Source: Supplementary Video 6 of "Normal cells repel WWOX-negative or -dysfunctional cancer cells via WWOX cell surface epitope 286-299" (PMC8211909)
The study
The authors ask how cells with functional WWOX, a tumour suppressor protein, and cells with absent or dysfunctional WWOX behave when they are grown facing each other. They film pairs of cell types seeded in the two chambers of a culture insert; removing the insert leaves a cell-free gap of about 500 µm.

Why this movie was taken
It is one pair from a larger set of pairings. Left: human glioblastoma U87-MG cells, classed as WWOX-dysfunctional. Right: mouse L929S cells (TNF-sensitive fibroblast line), classed as WWOX-functional. Both are untreated, in RPMI medium with 2% serum, at 37 °C and 5% CO2. Single greyscale transmitted-light view; no fluorescent marker is shown. The printed clock (apparently minutes:seconds) runs from about 0 to 2880 min (48 h). The legend says one picture per 10 min, but the clock and number of distinct frames suggest about 15 min. Scale bar 200 µm.

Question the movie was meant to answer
How does each cell population move, and does the appearance or condition of the cells on either side change over time?

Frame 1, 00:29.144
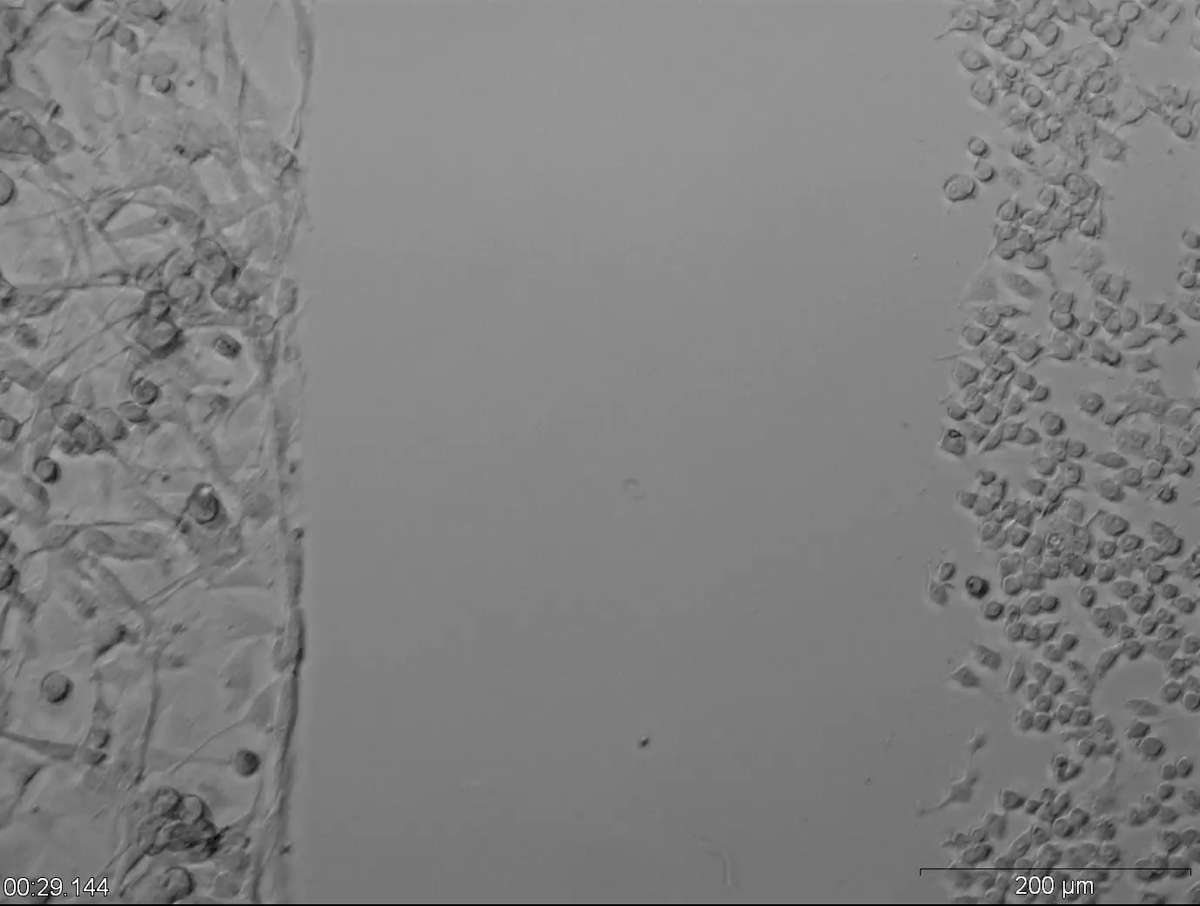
Two populations share the same medium but do not yet touch, so each can influence the other only through secreted factors until migrating cells meet. U87-MG glioblastoma cells on one side are large and flat with long, overlapping processes. Cells along their border lie stretched parallel to it, probably because the insert wall guided their spreading, and rounded cells sit singly or in clumps on the layer; these could be dividing, loosely attached or dying, which one frame cannot separate. The L929S fibroblasts opposite are much smaller, mostly compact and rounded to polygonal, in a loose sheet with bare patches. A few at their front already extend thin protrusions into the gap.

Removing the insert frees both edges. Adherent cells normally respond by pushing out actin-driven protrusions, gripping the substrate and pulling forward, while low serum should restrain division. WWOX is a tumour suppressor linked in other work to adhesion, migration and stress-induced death, so the test is whether the two sides advance, retreat or deteriorate differently. The lines also differ in species and tissue origin, so WWOX status alone cannot explain every contrast.

At under a minute, the roughly 500 µm gap is essentially empty, and both fronts remain near where the insert left them.

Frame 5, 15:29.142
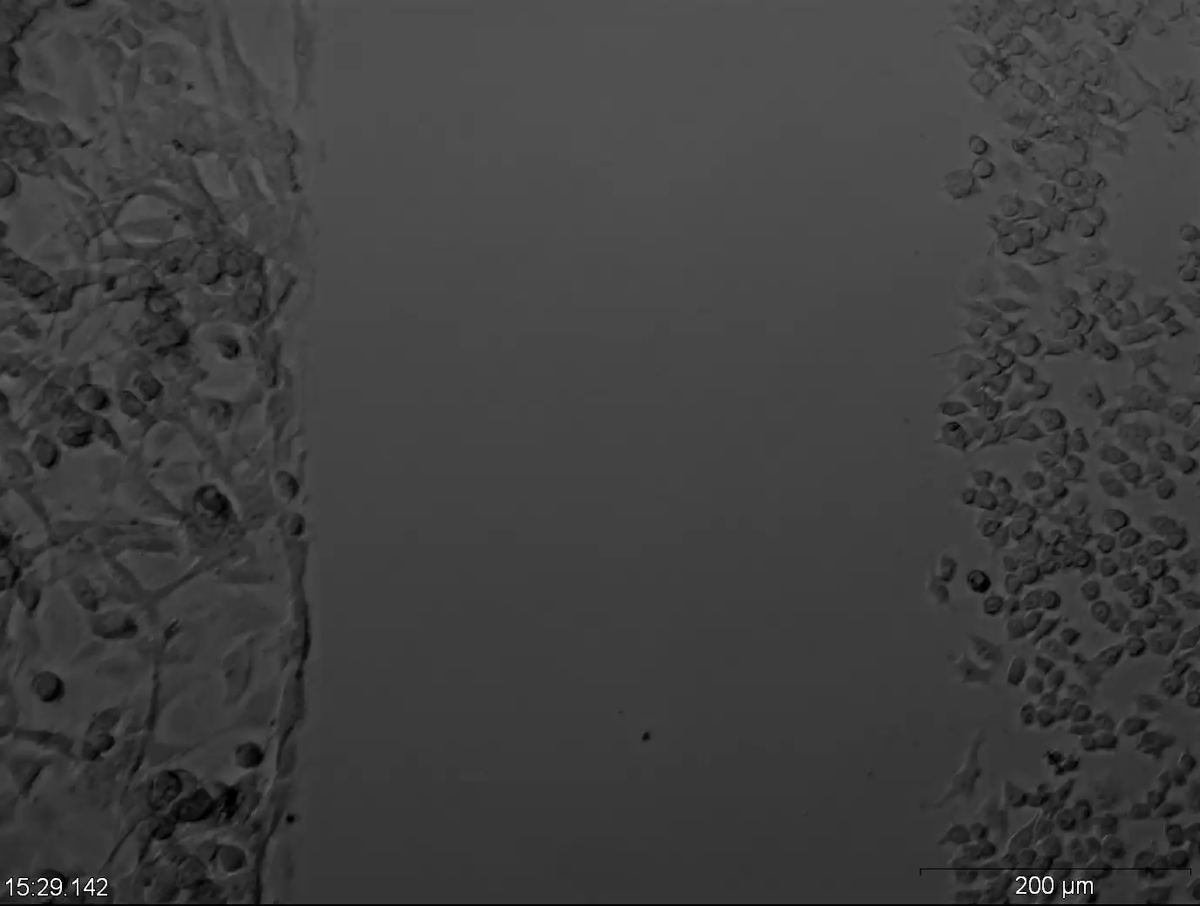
Both populations are remodelling in place rather than invading. After 15 minutes the gap is still empty and neither front has clearly advanced. That is unsurprising, because cells crawling at roughly 10-20 µm per hour would cover only a few micrometres in this time.

Within the U87-MG layer, cells change shape and overlap differently. At the border, two compact, rounded bodies now sit where stretched cells lay before. These cells have probably loosened their adhesions and let cortical actomyosin tension round them up, either to divide or because removing the insert disturbed them; a rounded cell could also have moved in from the layer.

Among the L929S cells, one rounded cell at the front has flattened and the stellate cell lower down has reshaped its processes, which suggests they are gripping the substrate. One cell behind the front looks dark and irregular, possibly blebbing, but this alone does not establish death. The overall darkening also affects the empty gap, so it is not cellular.

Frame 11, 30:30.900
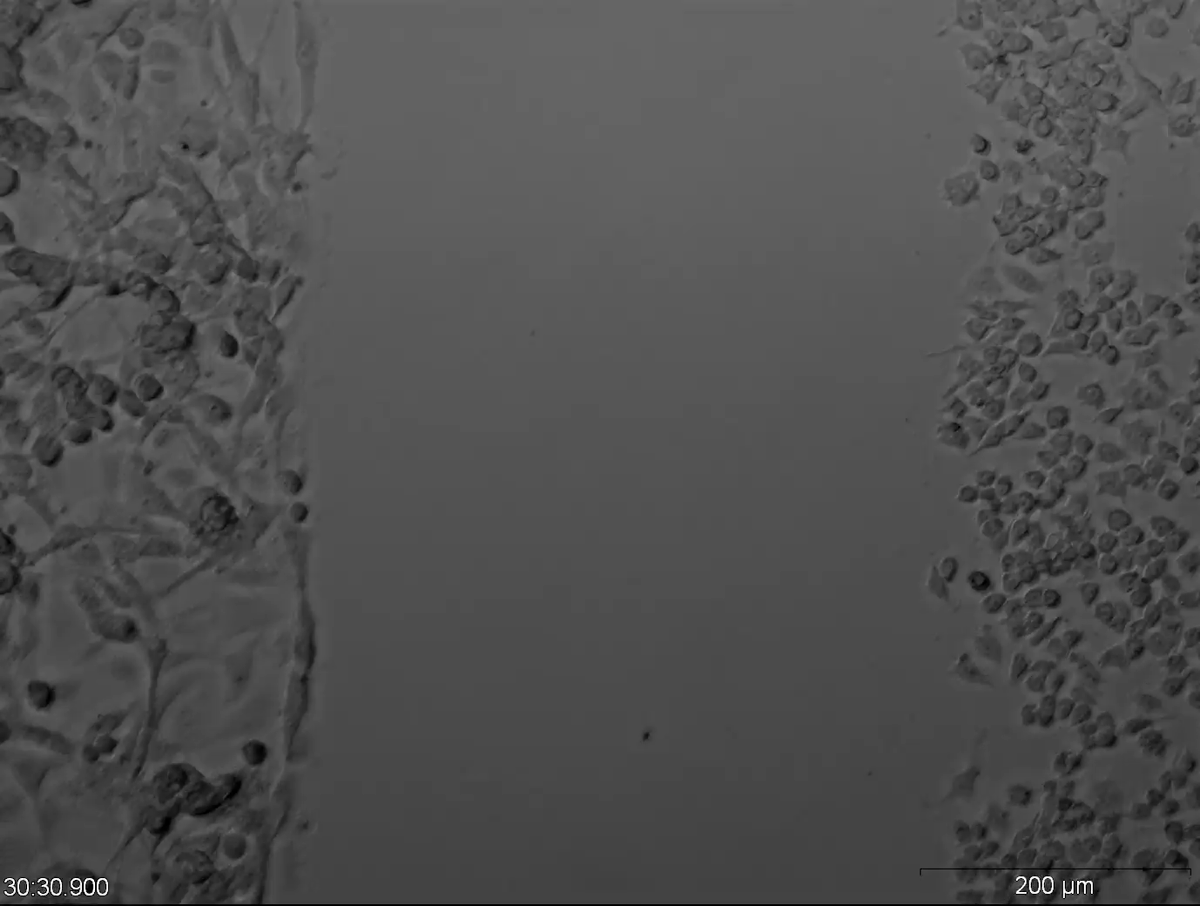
Both populations are still rearranging locally rather than migrating, and the gap remains open. Within the U87-MG layer, cells slide over one another and draw together: around the bare patch behind the front, they now form a more continuous cord ending in a compact clump. Cell-cell adhesion and actomyosin contraction probably drive this, though slight refocusing could sharpen the outlines. The two rounded border cells have neither respread nor detached, and sit slightly closer together; division, stress and weak attachment all remain possible. Higher along the border, a very faint fringe may be a thin lamella probing the gap.

The L929S cells also remodel without collective advance. The lower stellate cell has shortened its long processes, so its earlier reshaping was not a lasting grip. The dark, irregular cell behind the lower front has drawn into two smooth lobes joined at a cleft, which weakens the death reading and suggests that its blebbing accompanied cytokinesis. Near the upper front, a dark, rough-surfaced cell that was already dark at 15 minutes stays so, with its fate still unclear.

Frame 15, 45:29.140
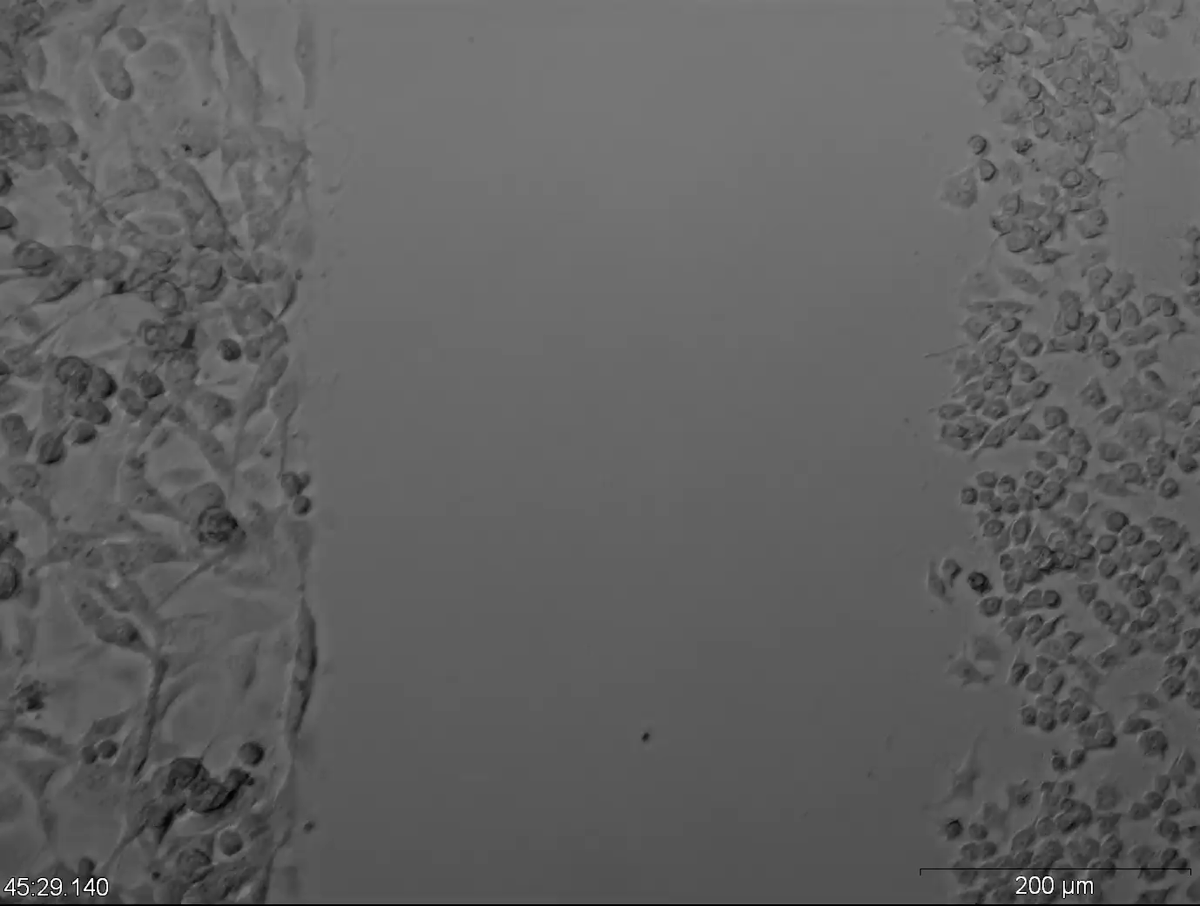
Both populations keep remodelling within their own sheets, and after 45 minutes neither front has clearly advanced. In the U87-MG layer, the clump at the end of the cord has loosened into distinct rounded cells. My earlier reading of it as adhesive, contractile compaction was therefore too strong; the contacts look transient, though a change in focus may also separate the outlines.

At the border, the two rounded cells have drawn almost together, and the upper one now looks lobed. That could be blebbing or an overlapping neighbour, and without a visible cleavage furrow it does not establish division. Deeper in the layer, a smooth round cell has turned ragged, consistent with vigorous cortical blebbing and possibly early death, but some cells recover from blebbing.

Among the L929S cells, the two-lobed cell behind the lower front has parted into two similar round bodies that stay side by side, most likely the daughters of one division, so low serum has not fully stopped the cell cycle. A spiky cell at the lower front extends a longer process, probably actin-driven probing, while most neighbours stay compact. The dark, rough cell at mid-front persists, and another dark one appears near the bottom; neither pattern suggests widespread deterioration.

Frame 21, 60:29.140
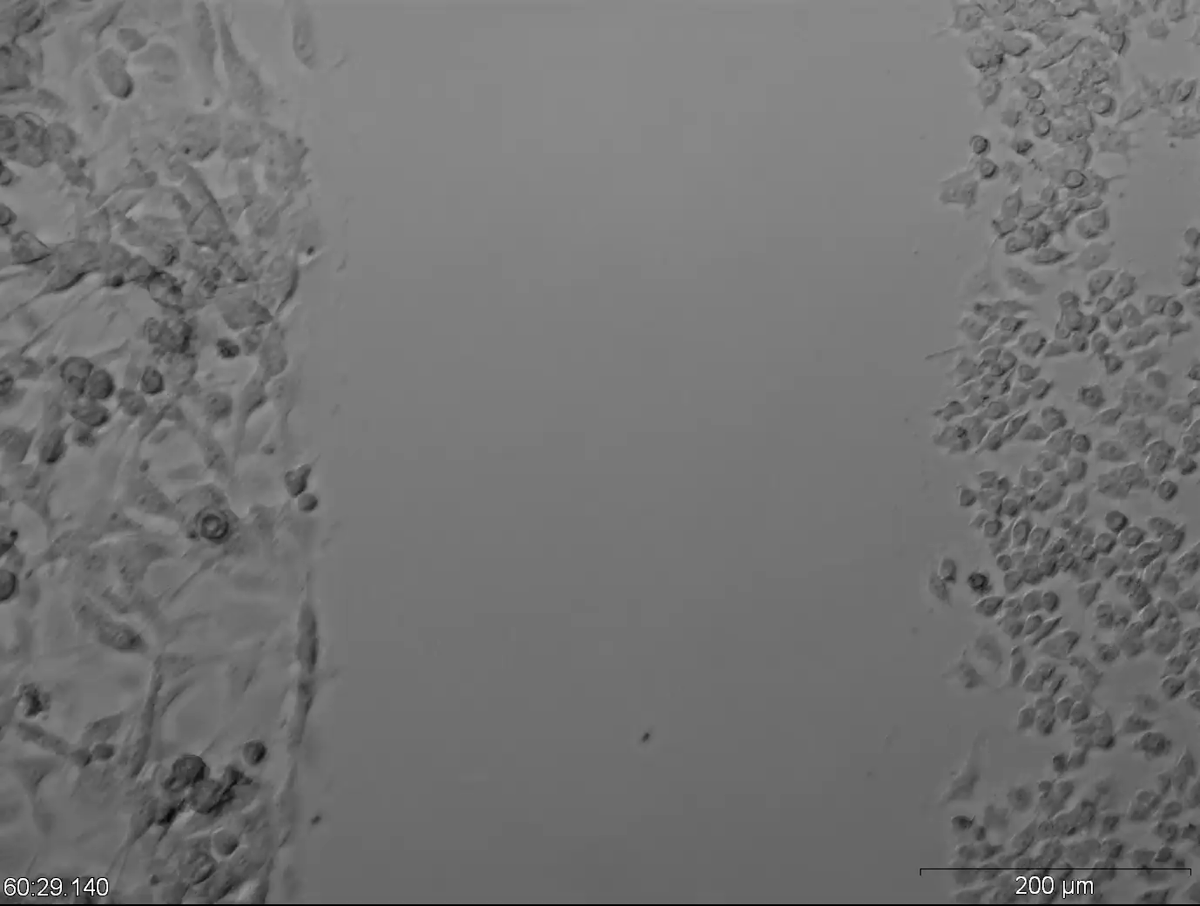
The U87-MG cells are now showing stronger surface activity, while their border still holds its place. Behind the upper border, several smooth, rounded cells have become knobbly clusters, and a small compact cell nearby has turned lobed. Such outlines fit cortical blebbing, where actomyosin pressure pushes membrane outward; some may be early apoptotic fragmentation, but the cells would have to stay broken up or detach to support that. In contrast, the large textured cell deeper in the layer now has a smooth, ring-like outline, so its roughness was not a steady march to death, though focus can alter this look.

At the border, the upper of the paired cells has become angular, suggesting renewed attachment, while its partner stays round. This weakens the division reading.

Many L929S cells look more angular or elongated, consistent with spreading and gripping. The dark mid-front cell persists, but the lower one has smoothed and paled, so darkness alone is a poor sign of death. Neither front has invaded the gap.

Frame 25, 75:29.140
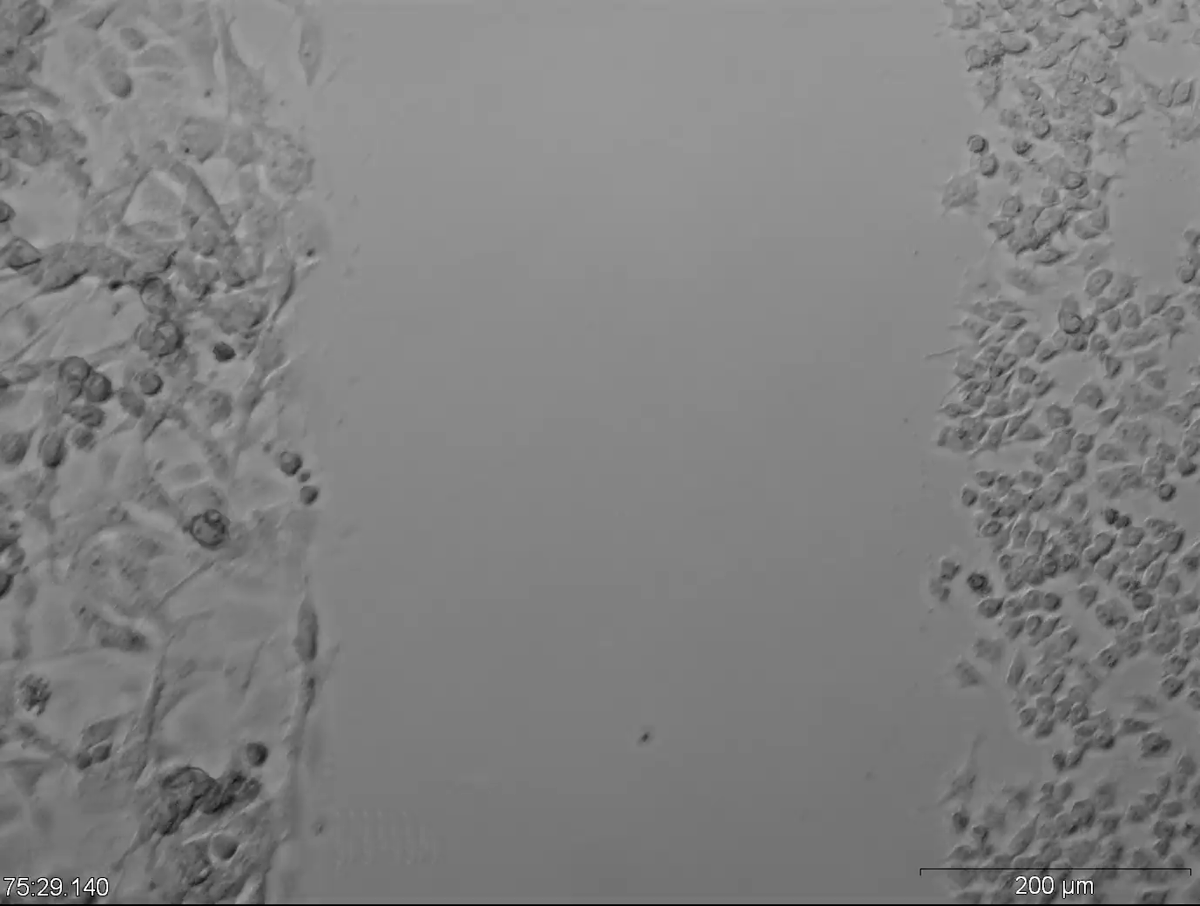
The U87-MG cells are changing their surfaces back and forth rather than deteriorating steadily. Behind the upper border, a knobbly cluster now has smooth, ring-like outlines and the small lobed cell has become compact and dark-edged. Such recovery fits bleb retraction by the actomyosin cortex, although the small cell could instead be condensing, an early death feature. Deeper in the layer, the ring-like cell now shows several rounded compartments, either vacuoles or overlying blebs, and a ragged cell lower down has become mulberry-like, consistent with vigorous blebbing.

At the border, the angular cell has rounded again, so my inference of renewed attachment did not hold. A small round body now lies between it and its partner, possibly a shed bleb or apoptotic fragment.

Among the L929S cells, one flat cell at the upper front has drawn in its corners, and one at mid-front looks more broken in outline, while most neighbours keep their shape. Neither population has entered the gap.

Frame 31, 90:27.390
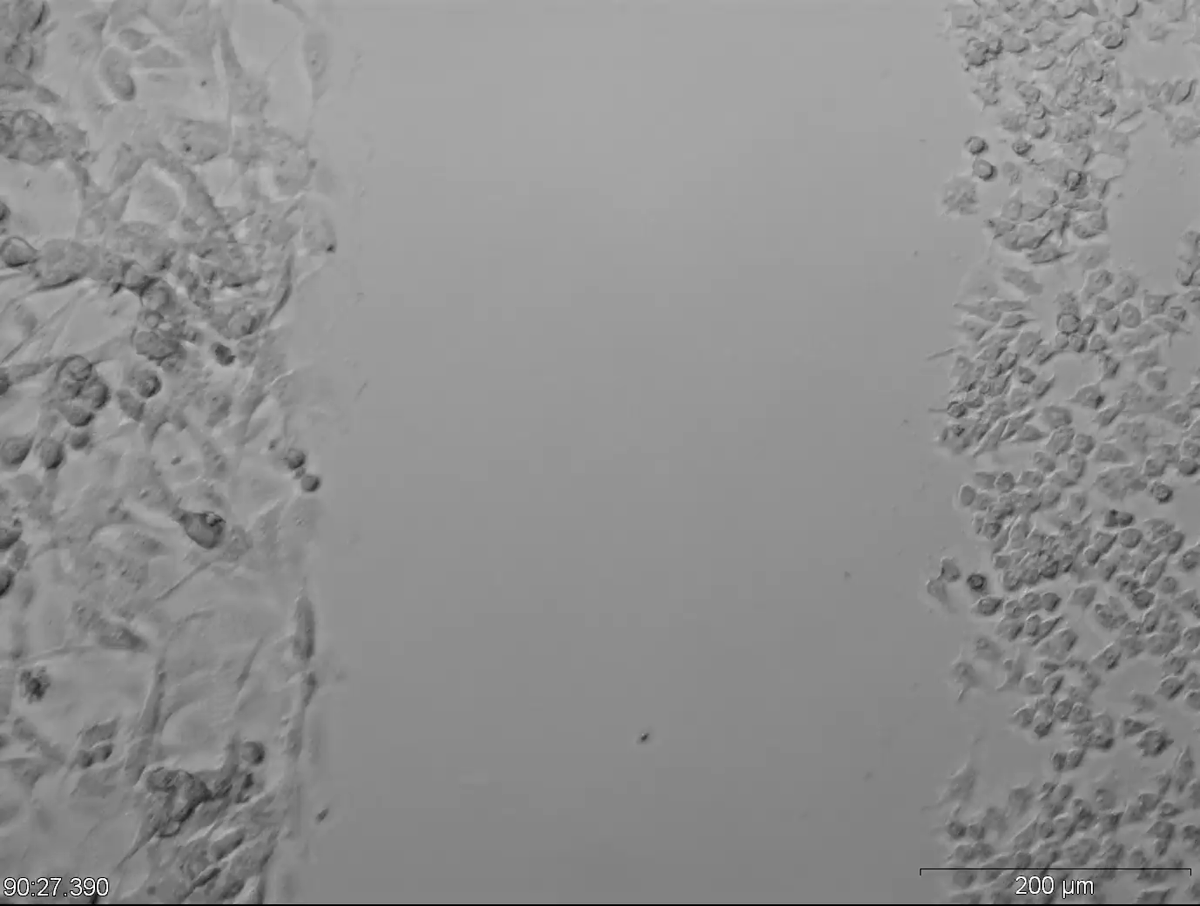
The U87-MG border is starting to probe the gap. At its upper part, a flat cell now has a broader, rounded margin, and the small dark body at its edge lies roughly 15 µm farther out. This fits a thin actin-driven lamella spreading before the cell body follows. It is one local protrusion, not yet migration of the front.

Deeper in the layer, the ring-like cell has become teardrop-shaped, tapering into a process, with its compartments reduced to a small cap at one end. It is probably retracting blebs and regaining polarity, which makes irreversible death less likely. The mulberry-like cell lower down has instead shrunk into a darker, ragged body. Early apoptosis is now more plausible there, though not proven. The border pair remains rounded.

Among the L929S cells, a few front cells, including one at the lower front, reach out short processes, while the dark mid-front cell persists. Most neighbours stay compact, with no collective advance.

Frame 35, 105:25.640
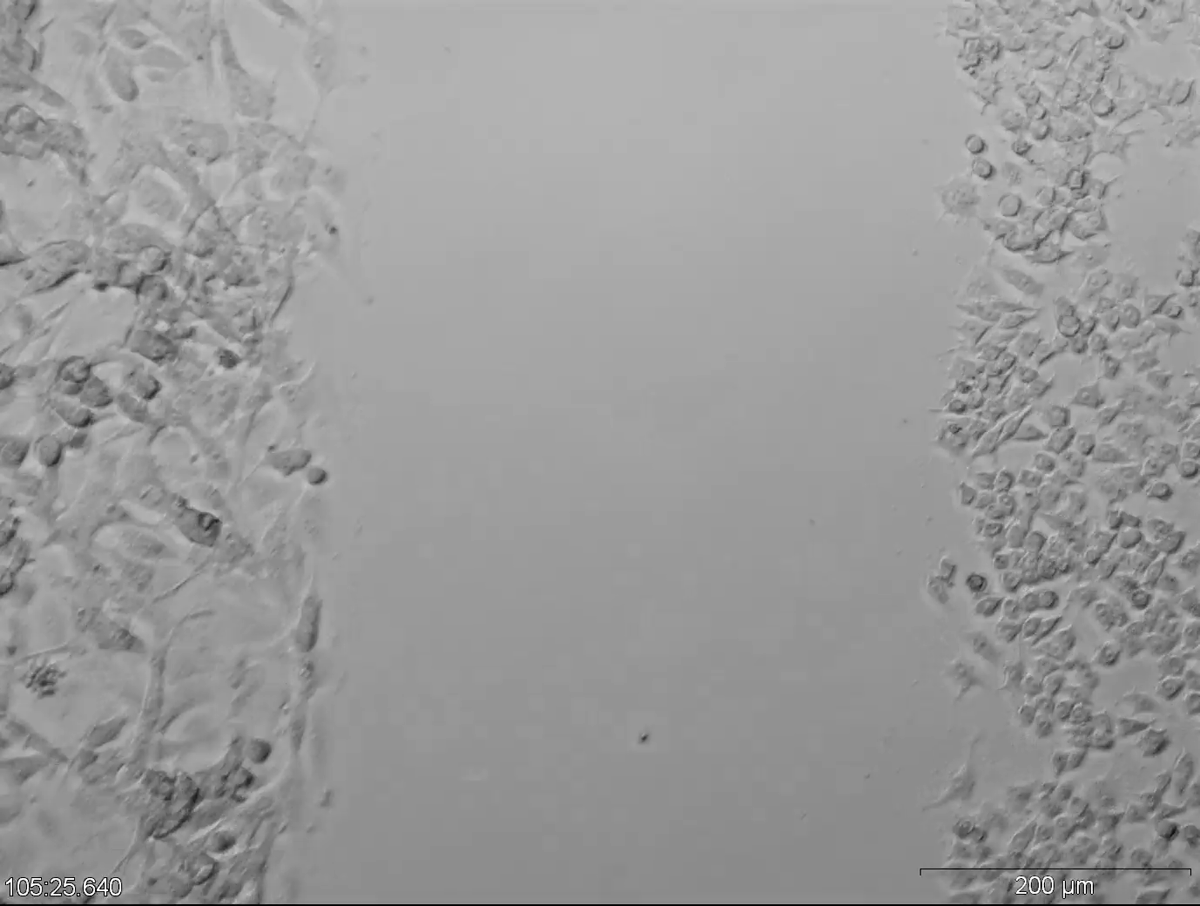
The U87-MG border is probing the gap further: the flat cell at its upper part now has a faint sheet of lamella beyond the small dark body that marked its edge. That body now lies within the margin, which supports local actin-driven spreading rather than a shift in focus. A faint thread seems to reach farther out, but its tip may be debris already there.

At the border pair, the upper cell has elongated and flattened while its partner stays round. This cell has rounded after such a change before, so regained grip is only provisional. Deeper in, the teardrop-shaped cell has lengthened and kept its cap, consistent with continued repolarisation. The ragged lower cell has re-expanded into separate knobs, so its shrinkage was not one-way; sustained blebbing or apoptotic fragmentation both fit.

Among the L929S cells, a lower-front cell has stretched into a spiky, branched shape, and a smooth round cell now stands out behind the upper front, possibly in mitosis. The sheet itself has not advanced.

